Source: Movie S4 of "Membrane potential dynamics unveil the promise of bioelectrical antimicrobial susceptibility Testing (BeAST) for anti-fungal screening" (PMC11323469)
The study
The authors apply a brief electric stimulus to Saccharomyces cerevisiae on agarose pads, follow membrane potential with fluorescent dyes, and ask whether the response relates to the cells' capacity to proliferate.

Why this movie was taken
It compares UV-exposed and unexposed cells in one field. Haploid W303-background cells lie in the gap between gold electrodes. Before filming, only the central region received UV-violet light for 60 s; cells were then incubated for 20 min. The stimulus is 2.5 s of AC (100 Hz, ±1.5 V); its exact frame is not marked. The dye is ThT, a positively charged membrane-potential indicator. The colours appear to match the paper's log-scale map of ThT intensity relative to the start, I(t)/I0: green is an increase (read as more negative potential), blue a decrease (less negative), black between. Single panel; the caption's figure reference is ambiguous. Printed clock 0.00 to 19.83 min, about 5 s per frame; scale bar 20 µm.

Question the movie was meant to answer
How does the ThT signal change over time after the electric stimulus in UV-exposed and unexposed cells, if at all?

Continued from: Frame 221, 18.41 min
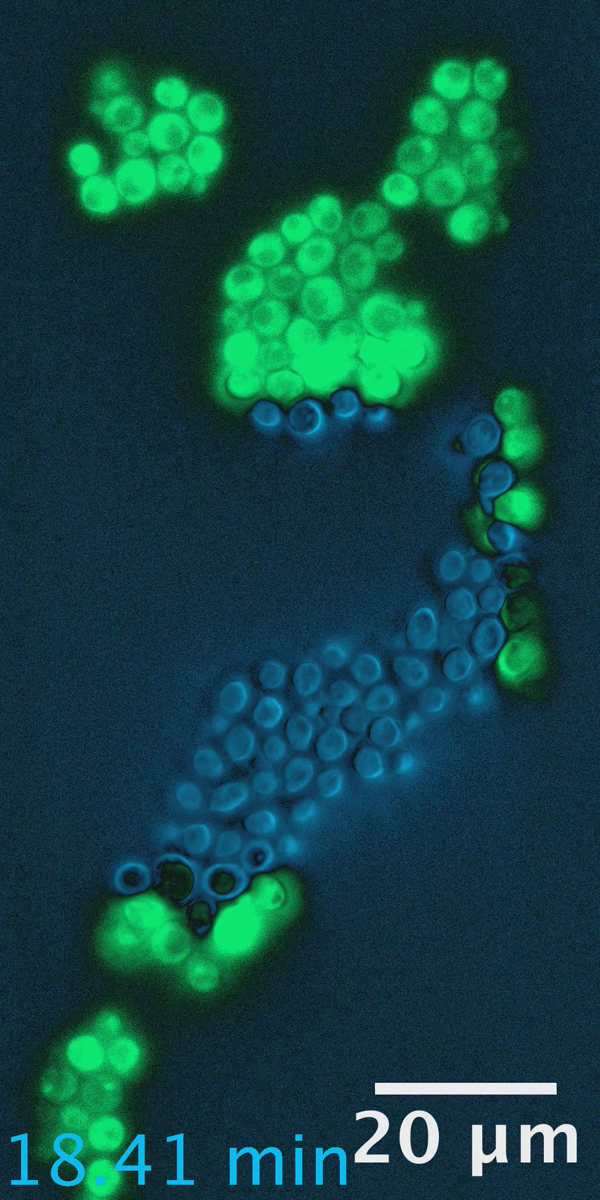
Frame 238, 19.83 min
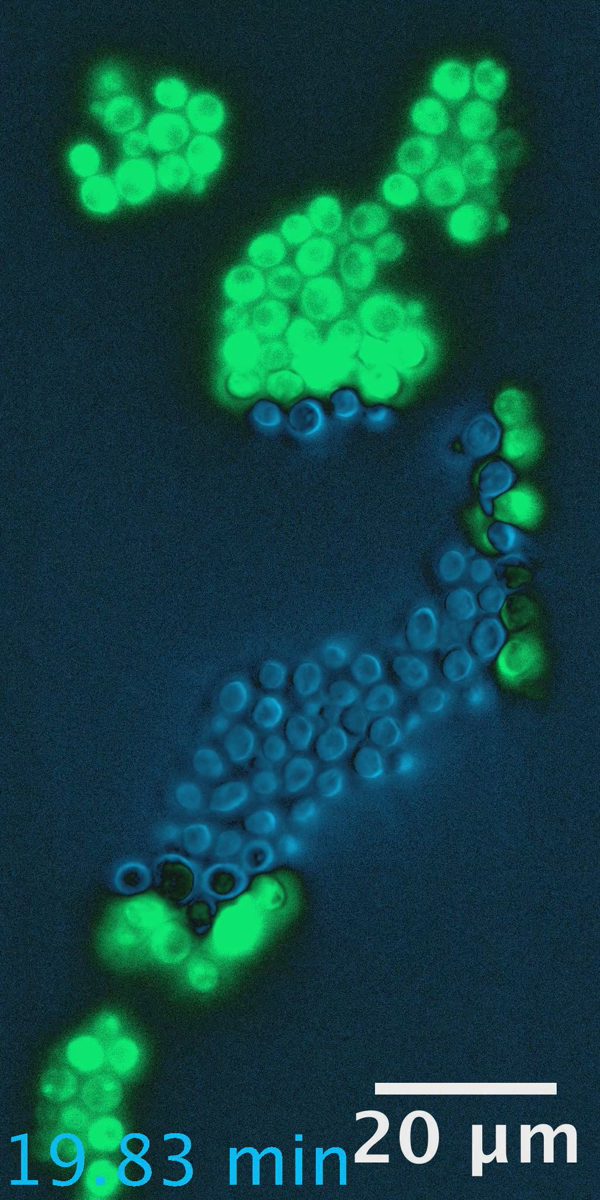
The outer yeast end the movie still taking up ThT, though only slightly over this interval, with a little more fill in the dimmer cells of the upper groups. No new rim cell converts, and the two flank cells stay slightly above start. The central cells end at their lowest ratio: after partly recovering from the early drop they have declined slowly since about 3 min. The pad has hardly changed over that time, so shared dimming cannot explain this. The two groups do move in opposite directions, but the central fall may be bleaching or leak of dye as much as voltage.

Sustained hyperpolarisation in unexposed cells, and impaired pumping or K⁺ efflux after UV, would explain this and would resemble the *Bacillus* result (PMC6511025). Proliferative yeast in the paper's separate recording also keep gaining ThT to 20 min, so lack of relaxation belongs to unexposed cells. Seconds of stimulus would then require a lasting cellular change. Slow dye equilibration, mitochondrial release of dye, prior ThT loading by UV, and delayed membrane damage at the rim remain open. An unstimulated control and absolute starting intensities would help separate them.

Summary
Budding yeast keep their interior negative mainly through Pma1 proton export and K⁺ transport, and a more negative cell draws in more cationic ThT. All cells start at a ratio of one by construction (0.00 min), and no group moves far before 0.67 min. Central cells then drop sharply by 0.84 min, probably at the pulse, and regain a little under half by about 2 min. From about 3 min they decline slowly, ending below the early trough, although the pad stays steady.

Cells outside the central zone gain ThT instead. Puncta brighten in the distant groups by about 1.0 min; whole-cell signal follows and is still rising at the end. Border cells fill one by one from about 1.25 to 12.5 min, some after a deficit and some in two steps. The simplest reading is sustained hyperpolarisation outside and failed hyperpolarisation, perhaps depolarisation, in cells whose pumping or K⁺ efflux UV impaired. Slow dye equilibration, release of dye from mitochondria, bleaching or prior loading of central cells, and membrane damage at the border could also contribute.

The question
The movie answers largely for timing and only partly for cause. ThT rises in the outer, probably unexposed cells and falls in most central, probably UV-exposed cells. The split appears within about 10 to 15 s of the drop, is clear by 3.35 min and is greatest at 19.83 min, with responding and non-responding cells in contact. The exposure boundary is inferred from position. The pulse is unmarked, but proliferative yeast in the paper's separate ThT recording dip at the same 0.75 to 0.84 min and then rise to 20 min, and the earlier bacterial apparatus fired after ten exposures (PMC6511025). That ties the start of both responses to the stimulus fairly well, while the long rise and slow central decline still lack an unstimulated control. The central decrease is not securely depolarisation, because these cells probably began with more ThT, which could bleach or leak.

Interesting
Border cells convert individually and steeply, and several pause at a partial gain for minutes before a second abrupt step, whereas distant cells load gradually. A partial UV dose might delay membrane failure or a voltage switch. I am confident of the timing but not the cause. Mapping the light dose and adding a membrane-impermeant death dye, with and without the stimulus, would test this.

Several distant cells show puncta before whole-cell signal, later with dimmer rounded interiors. In other work ThT collects in yeast mitochondria, is excluded from vacuoles, and fluoresces much more when mitochondria are uncoupled (PMC10532974). The later whole-cell rise could therefore report falling mitochondrial potential as well as a more negative plasma membrane. I am confident of the sequence, less of the organelles. Mitochondrial and vacuolar markers, plus an uncoupler, would test it.

A few cells at the lower end of the central cluster recover slowly, their interiors passing above start, two of them at about 16 to 16.5 min, while their edges stay below. Their compartments may redistribute dye differently after an intermediate dose. I am unsure, because focus shifts can create such rings. Confocal stacks with raw intensities and a vacuolar marker would help.

